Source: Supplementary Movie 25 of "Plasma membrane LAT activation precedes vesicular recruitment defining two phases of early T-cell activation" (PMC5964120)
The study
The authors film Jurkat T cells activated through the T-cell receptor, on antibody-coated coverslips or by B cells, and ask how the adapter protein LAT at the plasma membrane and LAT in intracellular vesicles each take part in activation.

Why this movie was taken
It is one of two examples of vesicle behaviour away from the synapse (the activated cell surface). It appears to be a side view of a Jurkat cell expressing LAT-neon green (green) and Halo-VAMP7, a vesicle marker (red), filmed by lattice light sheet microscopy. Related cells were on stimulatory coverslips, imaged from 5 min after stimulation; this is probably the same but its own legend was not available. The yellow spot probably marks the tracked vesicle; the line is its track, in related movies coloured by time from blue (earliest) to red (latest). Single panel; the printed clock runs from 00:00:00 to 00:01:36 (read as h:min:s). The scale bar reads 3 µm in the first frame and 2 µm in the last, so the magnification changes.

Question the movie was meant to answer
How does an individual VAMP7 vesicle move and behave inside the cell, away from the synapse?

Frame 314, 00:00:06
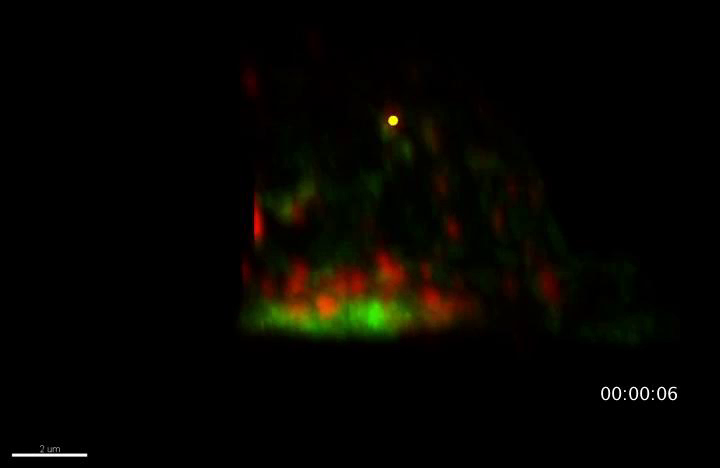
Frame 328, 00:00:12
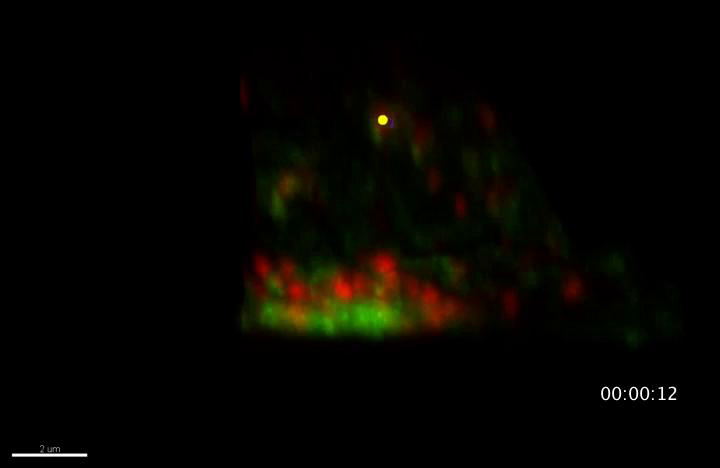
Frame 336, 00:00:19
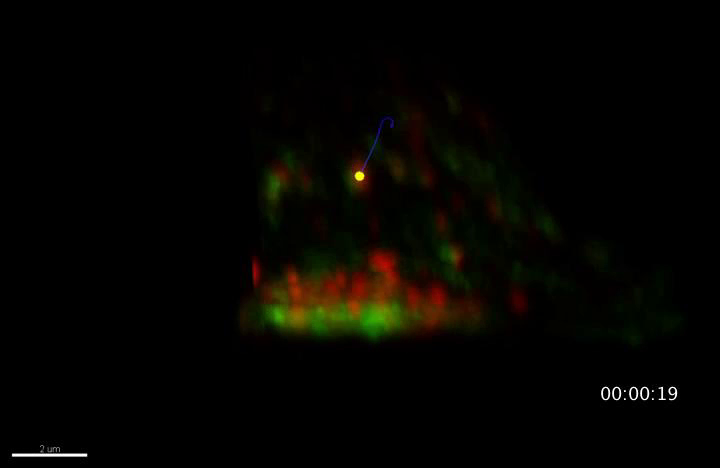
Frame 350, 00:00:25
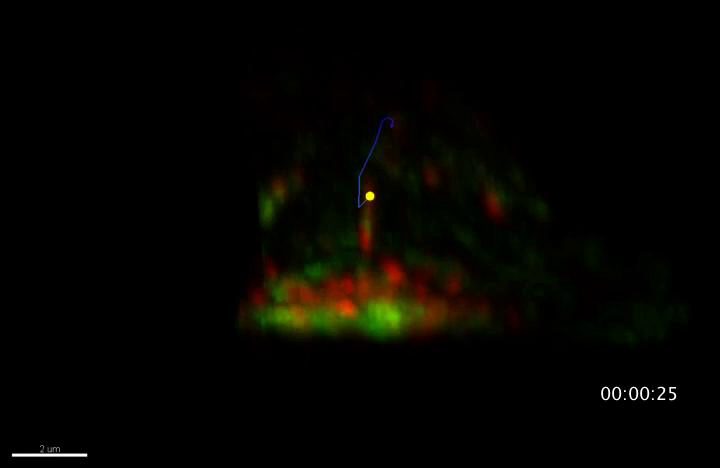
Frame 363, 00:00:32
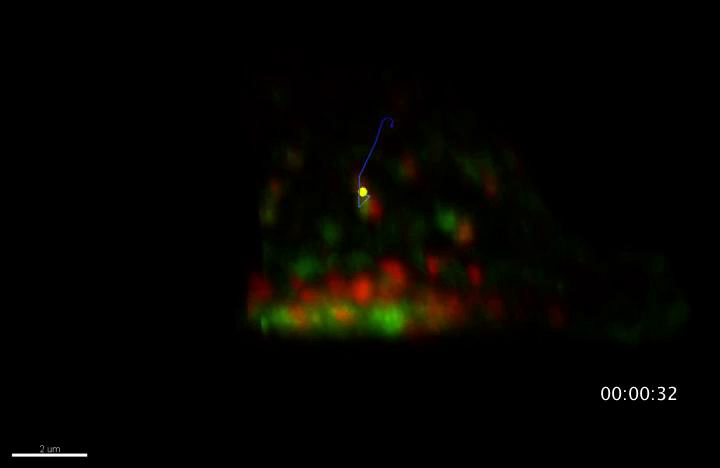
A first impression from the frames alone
The tallest part of the VAMP7 pool and the brightest synaptic LAT patch move together, out and back, while the pool sharpens into a mound. Seen: at 00:00:00 the VAMP7 pool is a fairly flat band. From about 00:00:44 it becomes a slope with a peak, and by 00:01:36 it is a steep stack of puncta. In the time points I compared, the peak lies within a few tenths of a micron of the position above the brightest synaptic LAT. From 00:00:06 to about 00:01:00 both shift roughly 0.8-0.9 µm toward the sloping side. After about 00:01:16 both come back about half a micron. VAMP7 foci elsewhere in the same LAT layer stay nearly in place, so this is not simple image drift. My notes treated the LAT patch sliding and the vesicle pool regrouping as separate events. Known: in activated T cells the centrosome approaches the synapse and focuses vesicles there. Inference: a centrosome-centred vesicle column and a LAT-rich membrane domain may be mechanically linked, or local vesicle supply may set where LAT is densest. Blurred out-of-plane signal that makes both look brightest where the cell is thickest is a rival explanation.

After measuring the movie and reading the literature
Vesicle crest and LAT patch drift with contact
In one T cell the top of the vesicle pool and the brightest LAT patch drift out and partly back together, but other parts of the contact drift too, and in another movie that is probably the same cell seen from a different angle the two lie about two microns apart, so a link between them is not shown.

The link proposed here cannot be tested with these files: there is no centrosome marker, membrane dye, perturbation or raw 3D data. What can be tested is one excursion in one cell.

A T cell on an activating surface keeps a flat contact rich in LAT, with a pool of VAMP7 vesicles above it. The first reader saw the pool's crest and the brightest LAT patch slide out together and partly back. That is real. Over 31 volumes the crest moves 0.80 µm out and up to 0.46 µm back; LAT moves 0.92 µm out and 0.24 µm back. Positions correlate at 0.89. They are not locked: the crest starts 0.6 µm outside the patch and ends 0.24 µm inside it, and in three late volumes another patch is brightest.

Did other foci stay still? Some did. Of four linked contact foci in the outward phase, two moved out and two hardly moved; all three later ones moved inward. On average they went about half as far as LAT. One focus followed through the excursion by hand, and the contact's outer edge, moved 0.6-0.9 µm out and about 0.3 µm back. With these accounted for, the crest-LAT correlation falls to 0.42 or 0.29. So shared movement explains much, but not clearly all: from step to step LAT follows the crest (0.31) better than the focus (0.10).

A second view weakens the link further. Brightness changes in Movie 26 match this movie at one offset (0.83 and 0.78), so it is probably the same cell. There the crest lies over 2 µm from the brightest LAT, which switches between two patches. Threshold and unknown camera tilt limit this, and the crest's own movement does agree between views at the lowest threshold. Movies 27 and 4 show no tracking, but are weak tests. Count: 0 of 3 measured movies repeat it.

The mound is partly an appearance: the crest shows no net rise; the inner shoulder sinks 0.3 µm.

The paper uses this movie for one vesicle near the membrane, with LAT increases beside it (Supplementary Figure 4). It reports pool recruitment with the centrosome and LAT flares at touchdown, and I found no report of this co-movement. Delivery of vesicular receptor as the centrosome docks is known in cytotoxic T cells.

I read the co-movement mainly as shared movement of the contact, made to look like alignment by one viewing angle. Leaning or spreading as its cause is inferred. A small true link in this cell remains possible, at about 8%.

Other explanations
1. Centrosome-centred vesicle column tied to a LAT-rich domain (about 10%). For: joint movement, the step correlation and residual partial r; some foci stay put. Against: other contact features move as well; crest and brightest LAT are about 2 µm apart in the second view; no centrosome marker.
2. Vesicle supply sets where LAT is densest (about 7%). For: single-vesicle LAT flares in the source paper. Against: the LAT patch starts 0.6 µm from the crest; brightest LAT jumps while the crest does not. Lag not tested: 31 points and one excursion.
3. Thickness or projection (about 20%). For: maximum-intensity side view clipped at the left; alignment lost in the second view. Against: a maximum projection does not sum thickness, and discrete features can be followed. No membrane dye, so untested.
4. Display or stage drift (about 3%). The image is nearly static between volumes, and the dome and some foci do not share the shift.

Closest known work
Nearest: PMC5964120, the source (passages, Figs 3 and 6 and Supp. Fig. 4 opened): same cells and markers, VAMP7 pool reaching the synapse with the MTOC, LAT flares under single vesicles. Not reported there in what was read: lateral co-movement of the pool crest and LAT patch. PMC4448150 (passages opened): in cytotoxic T cells the central receptor cluster forms before the centrosome docks and vesicular receptor arrives with it; different cell and marker, and delivery rather than lateral co-movement. PMC7916135 (passages opened): VAMP7 regulates anterograde LAT traffic to the synapse; no such dynamics in those passages. PMC12936205 (not opened, abstract opening only): outward microcluster movement guided by actin waves; actin was not imaged here. What is left as new: only a weak residual co-movement in one cell.

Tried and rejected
A fixed-start crest tracer returned a constant in Movie 26; replaced by a relative-threshold one. A 0.45 relative threshold, and at some late times 0.35, made the main-movie crest jump to other puncta, so the absolute-threshold crest was used; crest position is threshold-sensitive after about 70 s. Automatic linking gave 17 tracks of at least 8 points, few spanning the excursion; the long contact focus was then followed by a hand-seeded local maximum, so it is a chosen example. Movies 27 and 4: brightest LAT column against near-contact VAMP7 r=-0.66 and 0.00 (mean gaps 181 and 42 px), but Movie 27 has few VAMP7 structures at the contact and its camera changes early, Movie 4 is the earlier recruitment phase, and the measure is a brightest column, not a crest. Cross-channel lag not attempted.

